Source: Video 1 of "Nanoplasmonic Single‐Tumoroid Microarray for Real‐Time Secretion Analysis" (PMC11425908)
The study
The authors built a label-free chip, a gold nanohole array sensor with a PDMS microwell array on top, to follow VEGF-A secretion, size and movement of single colorectal tumoroids in normoxia, hypoxia (1% oxygen) or hypoxia after actinomycin D pre-treatment. Tumoroids come from the HCT116 line or from patients.

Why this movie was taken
To show the morphology of one HCT116 tumoroid over time in normoxia, without drug. The identification rests on the file's caption; the frames do not print the condition. It is a single-panel, transmitted-light, bright-field greyscale view with no fluorescent marker, cropped to one microwell unit: a central tumoroid well, a smaller detection well on each side, and connecting channels with micropillars meant to stop loose cells and debris. The pale vertical strip over the left detection well is probably the marked spectrometer slit. 10x objective, one frame about every 10 min; printed clock 0 to 21.71 h. Scale bar 100 µm.

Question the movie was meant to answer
How do the size, shape and position of an untreated tumoroid in the well behave over about 20 h?

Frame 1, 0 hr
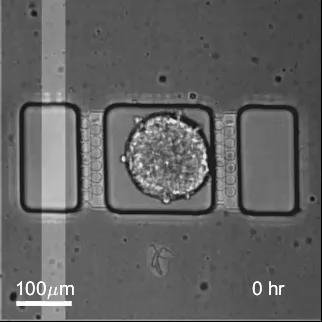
The HCT116 cells, a human colorectal cancer line, are packed into a single compact tumoroid, held together by cadherin-based adhesion. In this line other work found that P-cadherin and alpha-catenin are needed to build spheroids, whereas knocking down E-cadherin alone had no effect [PMC5773514]. It is nearly round and about 150-155 µm across in a well roughly 190 µm wide, resting against the wall on one side. The sharp, smooth margin suggests that contractile surface cells are pulling the aggregate toward a sphere. The grainy interior is many cells overlapping in a thick mass that scatters light, so individual cells cannot be resolved.

A few small round bodies cling to the rim. They may be shed or dying cells or blebs, but also living, poorly adhesive cells: HCT116 spheroids normally leave some round single cells unincorporated at their border [PMC5773514]. Both detection wells look free of cells, consistent with the micropillars keeping cells out while secreted molecules such as VEGF-A diffuse through the channels to the gold sensor. Secretion itself is invisible here.

At this size, oxygen and nutrients from the medium probably still reach most cells in normoxia. Dead cores are usually expected in much larger spheroids, above about 500 µm [PMC6646385]. Without drug, the cells should be able to divide, rearrange and shed. The recording asks how these activities, summed over about 20 h, change the tumoroid's size, outline and position. This frame sets the baseline: compact, well delimited and off-centre.

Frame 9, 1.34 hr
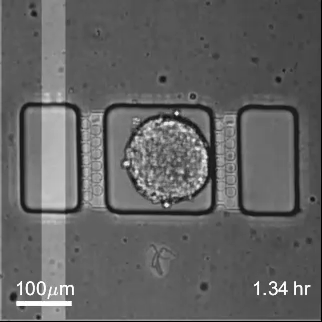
The tumoroid stays compact while slowly shifting by about 5 µm along the wall it rests against; its diameter is essentially unchanged. Two of the rim bodies travel roughly with it, so they are probably attached to its surface. The grain of the interior changes from frame to frame, consistent with cells jostling within an intact, cohesive mass, although slight focus changes or rolling could add to this. The drift could come from surface cells pulling on the wall or floor, or from passive settling or medium flow; the movie cannot separate these yet.

One rim body stays behind as the margin moves away from it, and now lies free as a dim cluster of granules. It is probably a shed, dying cell breaking up, or debris stuck to the well floor. Another body at the margin turns from dim to round and bright at about 0.84 h, perhaps a cell rounding up or coming into focus. No net growth is expected to show in only 1.3 h, well short of an HCT116 division cycle.

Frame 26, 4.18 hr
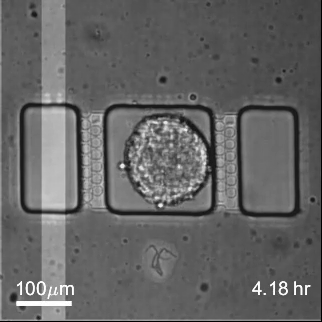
The tumoroid stays cohesive and pressed against the same wall while its surface keeps reorganising. It gains perhaps a few micrometres in outline, too little to separate growth from slight flattening or focus change. The margin is bumpier between about 2.3 and 3.7 h, then looks smoother at 4.18 h, consistent with surface cells protruding and being drawn back by adhesion and cortical tension.

The two remaining rim bodies argue against simple rolling in the plane of the image. The lower one slides about 10 µm along the margin toward the free side, but the one on that side moves slightly the opposite way round and outward, ending just clear of the visible edge. It is probably a loosening or shed cell, perhaps still tethered. The upper body is no longer distinct by 1.84 h, through detachment, reincorporation or loss of focus.

The free granular cluster also fades by then, weakening my suggestion that it was debris stuck to the floor. No shed cell appears in either detection well.

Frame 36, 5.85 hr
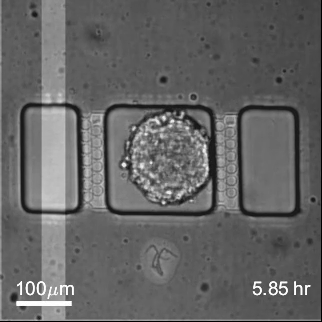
The tumoroid is still one cohesive mass, but its surface layer is loosening. It creeps about 3-5 µm back along its supporting wall toward the well corner, where bodies on its leading edge now almost touch the adjoining wall. Its width hardly changes and it lengthens by only a few micrometres, so this looks like a small movement with a rougher leading edge and without clear growth. Cell traction could drive it, but passive drift remains possible. Simple rolling in the plane of the image is unlikely, because the grain of the interior keeps its orientation to within a few degrees.

Small round bodies multiply on the rim, mainly on the free flank and, after about 5.3 h, at the leading edge. Unlike the earlier bumpiness, this has not smoothed by 5.85 h. Surface cells are probably rounding, blebbing or partly extruding; division and apoptosis cannot be told apart here.

The flank bodies come and go more than they travel. One that is round and bright at about 5.3-5.5 h dims into a streak by 5.85 h, while another, already present nearer the leading edge at 5.7 h, brightens; a third, lower on the flank, is bright until about 5.5 h and then is lost from view. The loosened body I described as clear of the edge barely moves and now seems joined to the rim by neighbouring bodies, favouring tethering over complete shedding.

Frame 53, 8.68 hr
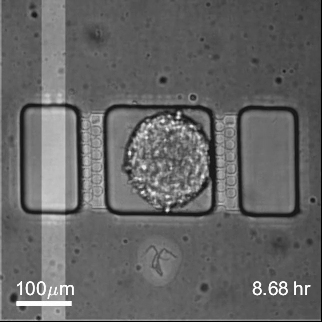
The tumoroid stops advancing into its corner and extends the opposite way, staying against the supporting wall. Its far pole moves gradually about 12 µm and tapers to a tip that almost touches the opposite wall, while the former leading edge holds or retreats slightly. This reversal argues against sustained directed migration. Cells at the tip may be pulling on the substrate, but crowding from within or a slow tilt could also reshape the mass. The outline gains perhaps 5-10%, compatible with growth, although flattening could do the same.

Much of the flank and leading-edge bumpiness smooths over, so the surface loosening I described was at least partly reversible, probably through adhesion and cortical tension. The flank body stays attached, slides about 10 µm toward the tapering pole after 6.85 h, then dims against the rim by 8.68 h: it is being drawn back in, degrading or leaving focus. The lowest rim body rides outward on the tip, still attached. Both detection wells remain free of cells.

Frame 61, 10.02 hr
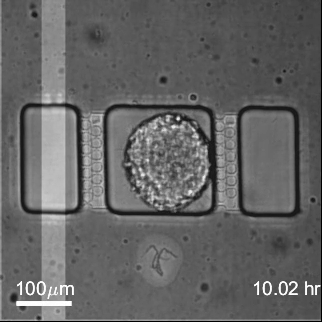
The tumoroid relaxes back toward a rounder shape without leaving the supporting wall. The tapered pole broadens into a blunt curve, mostly after about 9.2 h, but its end stays close to the opposite wall, so the tip is filled in from its flanks more than pulled back. The projected area hardly changes, so this is rearrangement with no measurable growth. Tension in surface cells and cell-cell adhesion probably drive the rounding, as in other aggregates that behave like viscous drops. It weakens the idea of sustained pulling by tip cells, although a small tilt could contribute.

The bodies at both poles stop projecting: the one at the former leading edge is nearly flush with the margin by 9.18 h, and the one on the tip fades between 9.35 and 10.02 h. Reincorporation is plausible, but loss of focus or breakdown is not excluded. The flank body persists and brightens again with little movement, so its earlier dimming was more likely a focus or optical change than loss or reabsorption.

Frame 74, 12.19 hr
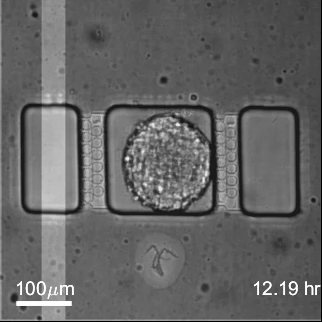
The tumoroid keeps rounding up, and its surface appears to shed a cell. At the former leading edge, beside a bright spot still within the rim, a body begins to project at about 10.2-10.4 h, stands out as round and bright between 10.5 and 11.4 h, and loosens from the margin. From 11.86 h mostly faint granules lie between the margin and the wall. This sequence fits a surface cell being extruded and breaking up, probably by apoptosis, although blebbing or loss of focus is possible. It suggests that local cell loss can continue while the aggregate stays cohesive. Beside it, a clear rounded bulge swells on the margin at about 10.2-10.5 h and sinks back by 10.7 h, a short-lived bleb or a cell rounding briefly, perhaps to divide.

The whole mass becomes about 5 µm wider and its lower end blunter, broadening its contact with the second wall. The projected area rises by about 5%, near the limit of what the outline can show. Growth is therefore possible here, alongside flattening against the walls; any division may be partly offset by loss or hidden in depth.

The flank body is lost from view after about 10.5 h. The bright body there later sits some 10–20 µm away and may be a different cell. Both detection wells stay free of cells.

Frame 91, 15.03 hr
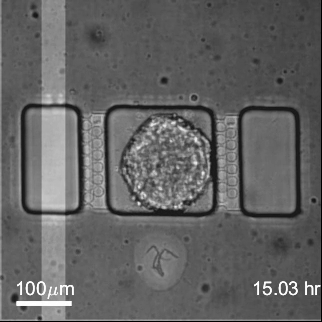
The tumoroid stops rounding and becomes angular while staying one cohesive mass, so cells are still actively reshaping its surface. After about 13.7 h, the free flank pushes out some 5 µm into a blunt point, and the margin between that point and the upper pole straightens into a facet. Straight edges under a bulge suggest taut, contractile surface cells. Rearrangement or division within could push the flank outward, although a slight tilt remains possible. The projected area changes too little to prove growth. My viscous-drop comparison therefore explains only the earlier relaxation, since a passive drop would not become angular again.

The margin spanning the corner between the two walls it touches is straight at about 13.2 h. A bright body bulges from it at 13.36-13.69 h and is gone by 13.86 h: extrusion, blebbing or a focus change. The margin is then straight again until about 14.5 h and bumpier from 14.7 to 15.03 h, suggesting that tension there partly relaxes. Other small bodies persist on the lower free flank, probably loosely attached or dying cells. Neither detection well contains cells.

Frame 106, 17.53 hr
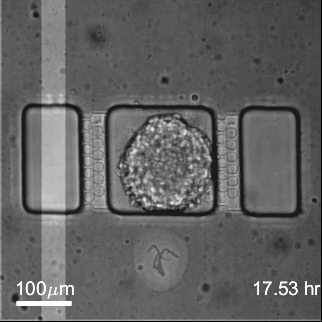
The tumoroid stays cohesive while its surface cells rearrange locally, making the margin more irregular without moving the mass much as a whole. The upper pole becomes a blunt cap by about 16.4 h, with a shallow shoulder facing the supporting wall, while the straight facet on its other side persists. Uneven contractility and adhesion among surface cells could maintain these shapes against rounding, although tilt could contribute. The small outline change does not show growth.

The corner-spanning margin straightens again by 15.9 h, so its earlier loss of tautness was reversible. A bright body appears just outside its lower end at about 16.0 h and stays there, in the well corner, through 17.5 h. From about 17.0 h further small bodies appear along this margin, which becomes bumpy and bulges slightly into the corner. The free-flank point broadens and roughens, with a small round body projecting from it by 17.5 h. Blebbing, rounding for division and extrusion all fit; no completed detachment is visible. The darker, finer-grained centre could reflect thickness or focus, so it does not establish a dead core.

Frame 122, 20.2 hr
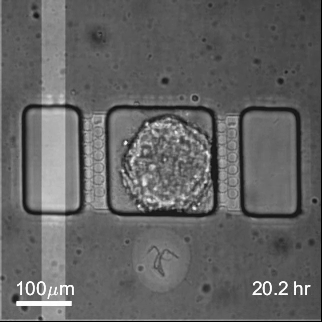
The tumoroid stays cohesive, but small bodies stand out more from its surface while part of the outer layer loosens. The body on the free-flank point turns bright by about 17.9 h, stands out from the margin through 19.7 h and is gone by about 20.0 h. A second emerges at the upper facet by 18.5 h and stays just off it, and another persists in the well corner. Their bright centres are only about 5-8 µm wide, but a round cell focuses light to a spot smaller than itself, and a typical HCT116 cell of about 1.2 pL [PMC6218095] would be near 13 µm across. Size therefore does not separate whole rounded cells from apoptotic fragments or blebs. Loss of the first could be detachment, breakdown or a focus change.

The shoulder beside the upper pole smooths, so that bulge was reversible, probably through renewed surface tension. On the lower flank and the corner side, banded layers develop outside a bright inner rim, most clearly after 18.9 h. At the flank point the outermost edge hardly moves, while the bright rim ends up roughly 15-20 µm inside it, so a surface layer seems to be coming away from the compact mass. Surface cells there are probably flattening or separating, though tilt or focus could contribute. There is still no clear growth, and both detection wells remain free of cells.

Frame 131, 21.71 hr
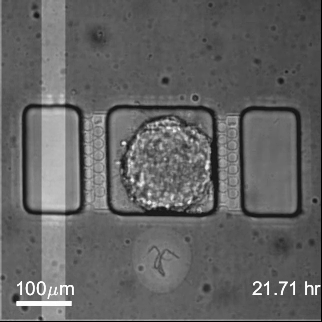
The tumoroid partly re-compacts its loosened surface on one side while another stretch loosens, so the reshaping continues to the end. The banded outer layers on the lower free flank become less distinct and lie closer to the bright rim by 21.71 h. This fits surface cells being drawn back by adhesion and tension, although a focus change could also hide the bands. Beside the upper pole, small bodies bulge from the margin facing the supporting wall from about 20.4 h; it then roughens and keeps a shallow notch, where neighbouring surface cells are probably contracting or protruding unequally. Under the upper pole itself, new curved bands appear from about 21.0 h, so the layering that fades on the flank has a counterpart there.

The small body off the upper facet persists, whereas the corner body stays bright until 21.37 h, then becomes faint and granular, suggesting breakdown or defocus.

The outline ends near 165 by 175 µm, against about 155 µm at the start by the same outer edge. The projected area has therefore grown by roughly 20-25% in small steps, most of them before 12.2 h. Growth is the likeliest reason, though flattening and surface loosening could contribute. The untreated tumoroid remains cohesive, lodged against two walls, with both detection wells free of cells.

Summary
The HCT116 tumoroid behaves as a cohesive living aggregate: its outline reflects the balance among cell-cell adhesion, cortical tension, traction, division and loss, none of which was measured directly. It starts as a nearly round mass about 150-155 µm across, held against one wall (0 h). After a small first drift it creeps a few micrometres along that wall toward a corner while its surface loosens and small bodies collect on it (4-6 h). It then reverses, extending a tapered pole to the opposite side of the well (6-8.7 h), and rounds up as the taper fills in (9-12 h). Its contact there persists and broadens, so it ends in a different corner from the one it first approached. From about 13.7 h it becomes angular, with facets and reversible bulges. Late on it carries or releases small bodies and partly loosens and re-compacts its outer layer (18-21.7 h). It never breaks apart. VEGF-A secretion is not visible here.

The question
The movie answers partly. Shape is clearest: the tumoroid goes from round (0 h) to tapered (8.68 h), rounded (10-12 h) and irregular (17.53 and 21.71 h), always cohesive. Position is fairly clear: its centre ends only about 10-15 µm from its start, so it shows confined shifting without sustained migration or in-plane rolling. Size is less certain. The outline grows to about 165 by 175 µm, roughly 20-25% in projected area, mostly by 12 h and with little net gain after 17.5 h. That is less than the nearly 60% expected if every cell divided at the 22 h measured in other HCT116 spheroids [PMC6218095] and height grew in proportion. Growth is plausible, but flattening or tilt could contribute, because height is unseen. The sister movies help: the hypoxic HCT116 tumoroid also enlarges, becomes faceted and settles into a corner, so none of this is specific to normoxia. The one pre-treated with actinomycin D in hypoxia shrinks over about 11 h and then loosens into separate rounded bodies, so enlargement and lasting cohesion probably depend on continued transcription. Each condition is shown by a single tumoroid.

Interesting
1. The tumoroid rounds up, then becomes faceted (10-17.5 h). A passive viscous drop would stay round, so surface contractility probably varies in space and time. Confidence: moderate, since tilt or pressure from the walls could mimic it. Test: image myosin and P-cadherin, the cadherin HCT116 spheroids need [PMC5773514], in 3D, with and without a ROCK or myosin inhibitor.

2. The tumoroid reverses direction and then keeps a broad contact with the second wall (6-21.7 h). Cells may adhere there, or the enlarging mass may simply be confined; the hypoxic tumoroid also ends pressed into a corner, so a slight slope or flow in the chip is another possibility. Confidence: high for the reversal, low for the cause. Test: compare adhesive and non-adhesive walls, block integrins, use wider wells, and track flow with beads.

3. Small bodies come and go on the rim while the outline enlarges, most clearly at 10.2-11.9 h and 18-20 h. Cell loss may offset division, so size could understate turnover and distort secretion normalised to size. Some may instead be living, poorly adhesive cells. Confidence: moderate for shedding, low for apoptosis. Test: combine a caspase reporter, a nuclear label and volume imaging with VEGF-A readings.

